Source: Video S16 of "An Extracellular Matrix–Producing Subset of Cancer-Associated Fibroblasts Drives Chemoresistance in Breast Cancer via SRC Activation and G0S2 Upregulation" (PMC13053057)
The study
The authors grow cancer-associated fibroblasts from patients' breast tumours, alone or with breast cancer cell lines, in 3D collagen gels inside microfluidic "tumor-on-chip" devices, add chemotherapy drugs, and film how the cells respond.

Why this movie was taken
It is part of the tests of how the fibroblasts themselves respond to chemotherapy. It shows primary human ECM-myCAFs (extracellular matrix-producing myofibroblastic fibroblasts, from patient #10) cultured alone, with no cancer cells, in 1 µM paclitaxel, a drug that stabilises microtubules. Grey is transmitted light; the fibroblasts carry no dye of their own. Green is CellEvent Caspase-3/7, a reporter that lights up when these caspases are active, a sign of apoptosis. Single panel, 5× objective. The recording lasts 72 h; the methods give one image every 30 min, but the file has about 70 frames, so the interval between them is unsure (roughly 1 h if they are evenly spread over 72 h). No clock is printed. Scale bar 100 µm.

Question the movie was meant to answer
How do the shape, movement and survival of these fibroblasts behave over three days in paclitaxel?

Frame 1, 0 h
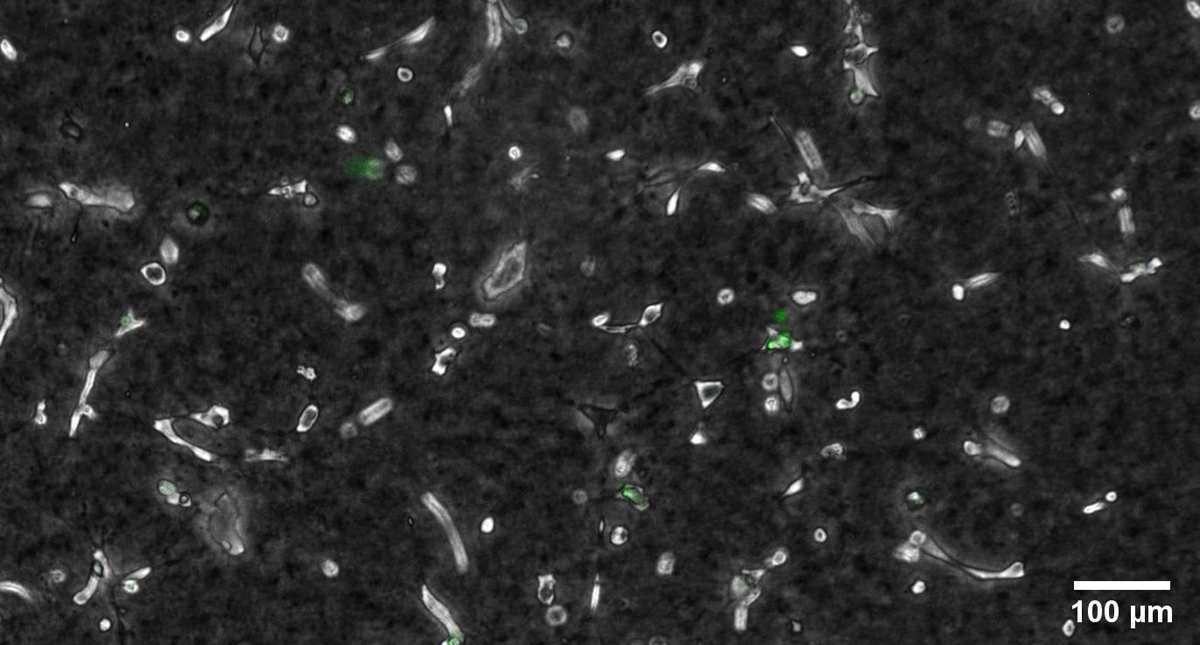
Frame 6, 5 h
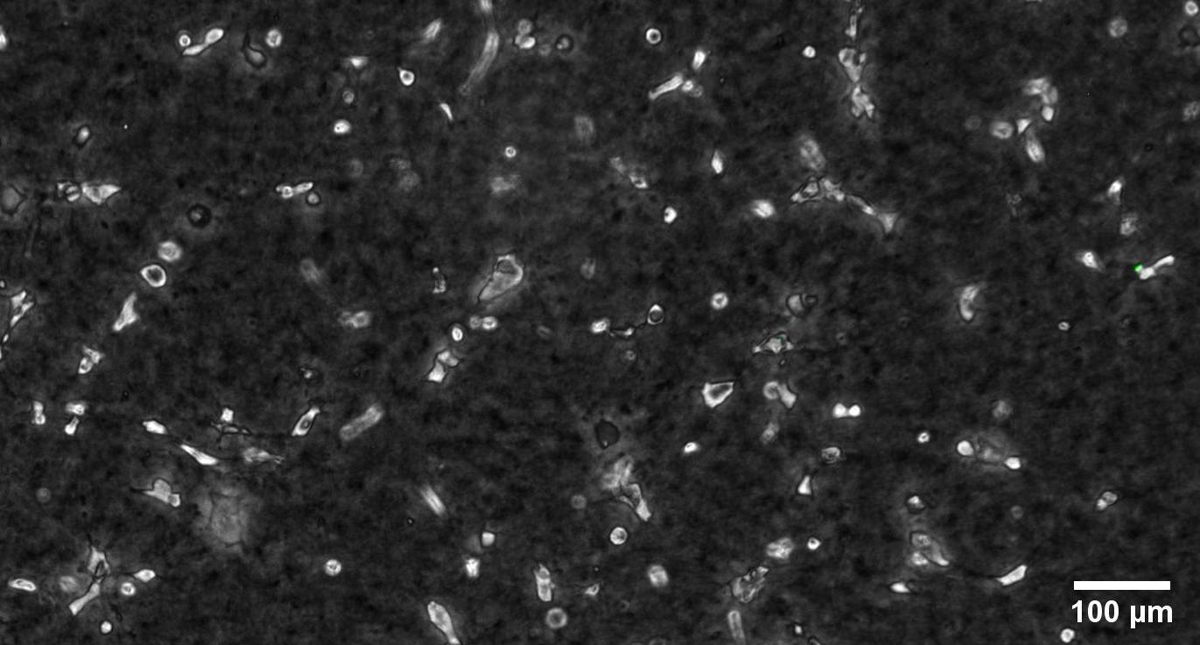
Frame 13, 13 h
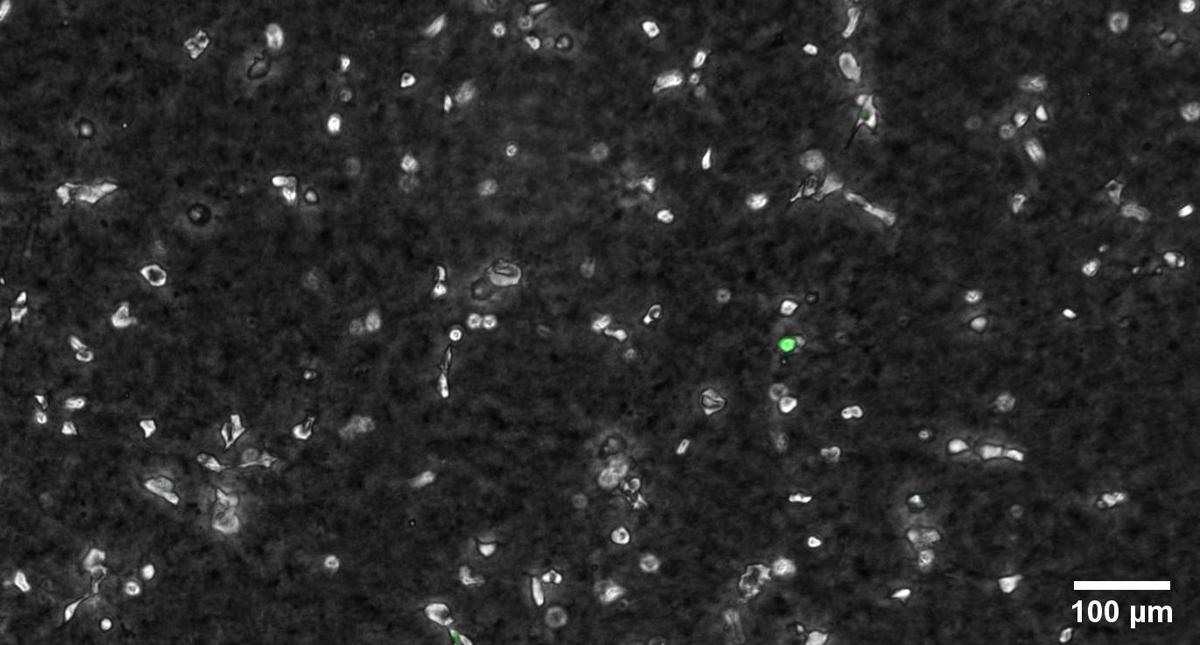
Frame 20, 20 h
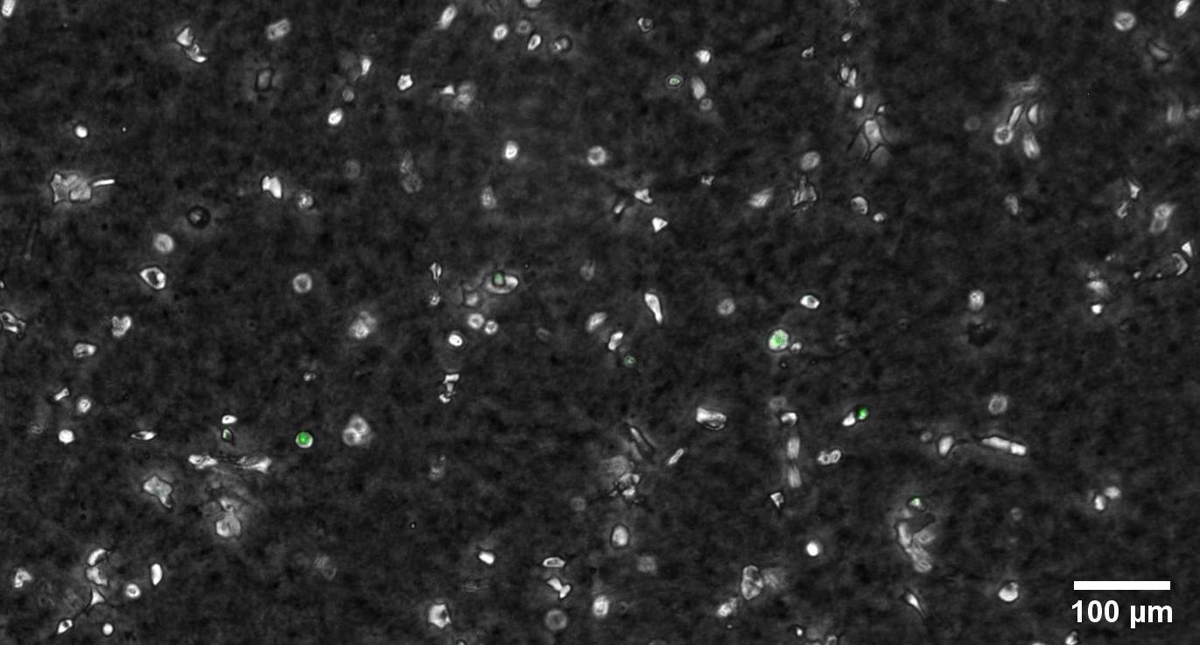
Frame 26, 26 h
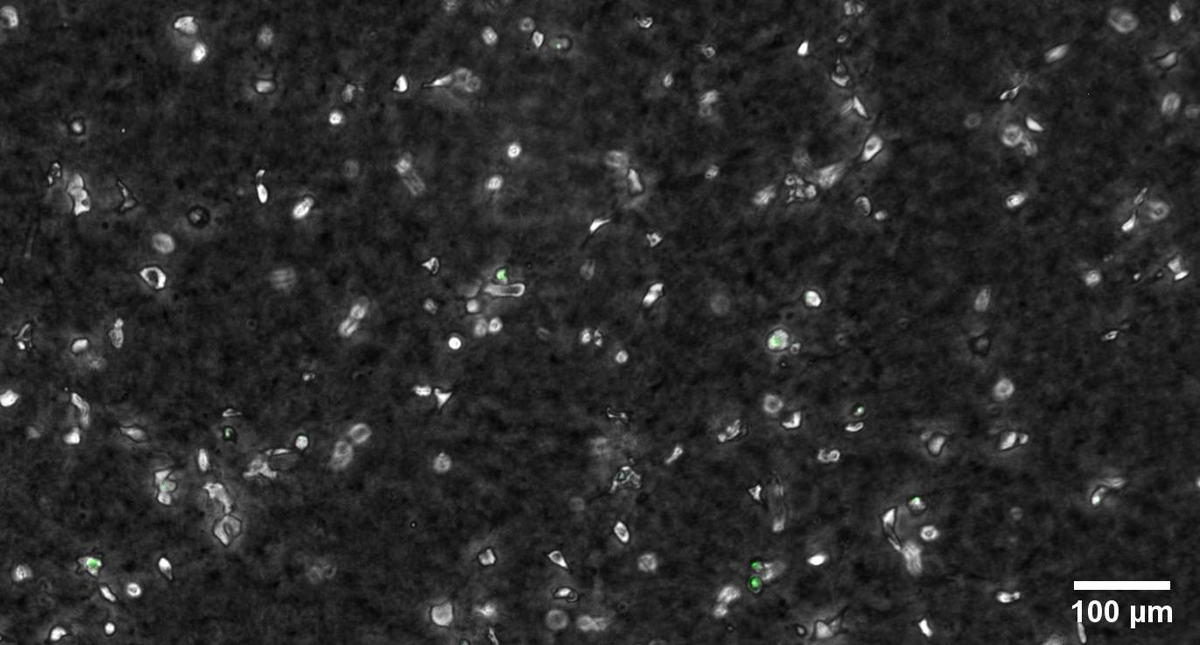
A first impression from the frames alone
Long fibroblasts break into several caspase-negative bodies that stay active, possibly cytoplasts rather than whole cells. Seen: an apparently continuous vertical strand about 80 µm long at 0-1 h is two bodies by 3 h and about three by 5 h. The oblique spindle, continuous at 1-3 h, has parted by 5 h into bodies that lie tens of micrometres apart. The upper fragment keeps changing corners and lengthening to about 24 h without caspase signal. Established: contractile cells can pinch or tear when tension exceeds support, and anucleate fragments can crawl. Inference: paclitaxel-stiffened, poorly renewed microtubules plus strong myofibroblast contractility could sever cells into living pieces. That would inflate object counts, lower the measured elongation and make shape statistics partly a fragmentation readout. The notes considered only cells joined end to end.

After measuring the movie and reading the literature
Long fibroblast strands come apart early in paclitaxel
In one movie, at least five long fibroblast objects came apart within about five hours in paclitaxel; the pieces of the two strands checked showed no caspase signal and most look like whole neighbouring cells letting go, but without a nuclear stain or a same-donor control neither cell-breaking nor a drug effect can be tested.

Two tests that would decide this cannot be run: there is no nuclear or membrane label, and no vehicle movie from the same donor. So the cause and the number of cells in each strand are untested.

What is seen is firm. Fibroblasts in collagen often lie in a line, and at 5x without stain two touching cells can look like one. At least five long objects part in frames 1-6, in a field with 16 segmented objects over 50 px at the start. The left-hand strand is one bright object in frames 1-2, two bodies at frame 4 and three at frame 5. The spindle parts at frame 4, its halves about 60 px apart centre to centre by frame 8. In these two cases no caspase signal appears to frame 24, and the upper spindle body keeps changing shape. A detector run forwards and backwards gave 14 splits to 3 merges in frames 1-24, then 10 to 8. It misses two visible partings and includes clusters and focus changes. Untreated and doxorubicin movies from another donor show no early excess (3 to 2 each), but their cells look different.

Are these torn cells? At parting the pieces are the size of isolated compact bodies. In one rejoining, two bodies apart at frames 20-22 look like a single bent strand at 25-27, so a continuous look does not prove one cell. Bright objects number 106 at frame 1 and 112 at frame 13, at most 122 in sampled frames, while long ones fall from 16 to 8 and later 3. Most loss of length is shortening, not multiplication.

Some measurements go the other way. No boundary is visible in the rod or spindle at the start. Some pieces later fall below the usual compact size, and bright area is not conserved, so size cannot settle cell number.

I favour neighbours shortening and letting go (about 70%, inferred) over severing of the two named strands (about 17%). A small severing is likely in one of the five: a ringed, possibly nucleated body parts from a thin process that beads and shrinks. The nearest result I opened is dendritic cells rupturing into motile pieces when microtubules are removed.

The source paper reports altered motility and shape with little death, and shows 0 and 72 h images from another patient. It does not describe partings, and gives no shape statistics that fragmentation could distort. A nuclear and membrane label over the first six hours, beside same-donor vehicle, would settle it.

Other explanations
A. Single cells severed into living pieces, some without a nucleus (about 17% for the two named strands). For: unmarked bodies, a thinning neck, both ends drawing back; precedent when microtubules are disturbed. Against: whole-cell size at parting, near-flat count, 1 example of separate cells looking joined. A lesser form, loss of a thin process, is the likely reading in 1 of the 5 partings: near (630,326) a ringed body parts from a process at frame 3, and the process beads and shrinks by frame 8. 
B. Focus or overlap of bodies at different depths (about 10%). For: 5x transmitted light, detector hits of this kind. Against: in-focus necks that thin, then ends that retract. 
C. Daughter cells completing separation (about 3%). For: paired rods of similar width. Against: no rounding seen beforehand; nothing before frame 1 can be seen. 
D. Apoptotic break-up: disfavoured in the 2 cases measured (no caspase signal to frame 24; continued movement). One detector hit, near (857,65), does include a caspase-positive body.

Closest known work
Nearest that I opened: PMC7265309 (Kopf 2020; passages read). Dendritic cells in nocodazole rupture into motile pieces in collagen gels; Lfc-null cells fragment into migratory cytoplasts in over 25% in multi-path channels. Same: loss of coherence in 3D when microtubule control fails. Differs: immune cells, microtubule loss rather than stabilisation, fast migration. Left as new: only the description of early parting in tumour fibroblasts in paclitaxel, one movie, with severing unproved. 
PMC13053057 (source; opened): reports changed motility and shape with little death; not the partings. 
PMC5893312 (abstract only): microtubule-cored protrusions, EB1 and dynein in 3D cancer cell migration; no such fragmentation in the abstract. 
PMC6310885 (abstract only): dynamic microtubules drive fibroblast spreading; consistent with shortening. 
Searches in checks gave no direct match among titles and abstracts.

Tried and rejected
Stage drift as the cause: shifts too small. Inflated object count: small at most (106 to a sampled maximum of 122). Time-reversed detector: early excess in the main movie, none in S13/S14, but it is gone after frame 24 (10 splits, 8 merges) and inspection shows mixed hits and two misses, so rates are only indicative. S13/S14 as controls: other donor and branched, dark-edged cells, so they are not a proper vehicle. Conservation of bright area as a test of cell number: fails, because area falls throughout. Expected cell number from seeding density: dropped, optical depth unknown. First registration script failed on a missing module, rerun in a check.

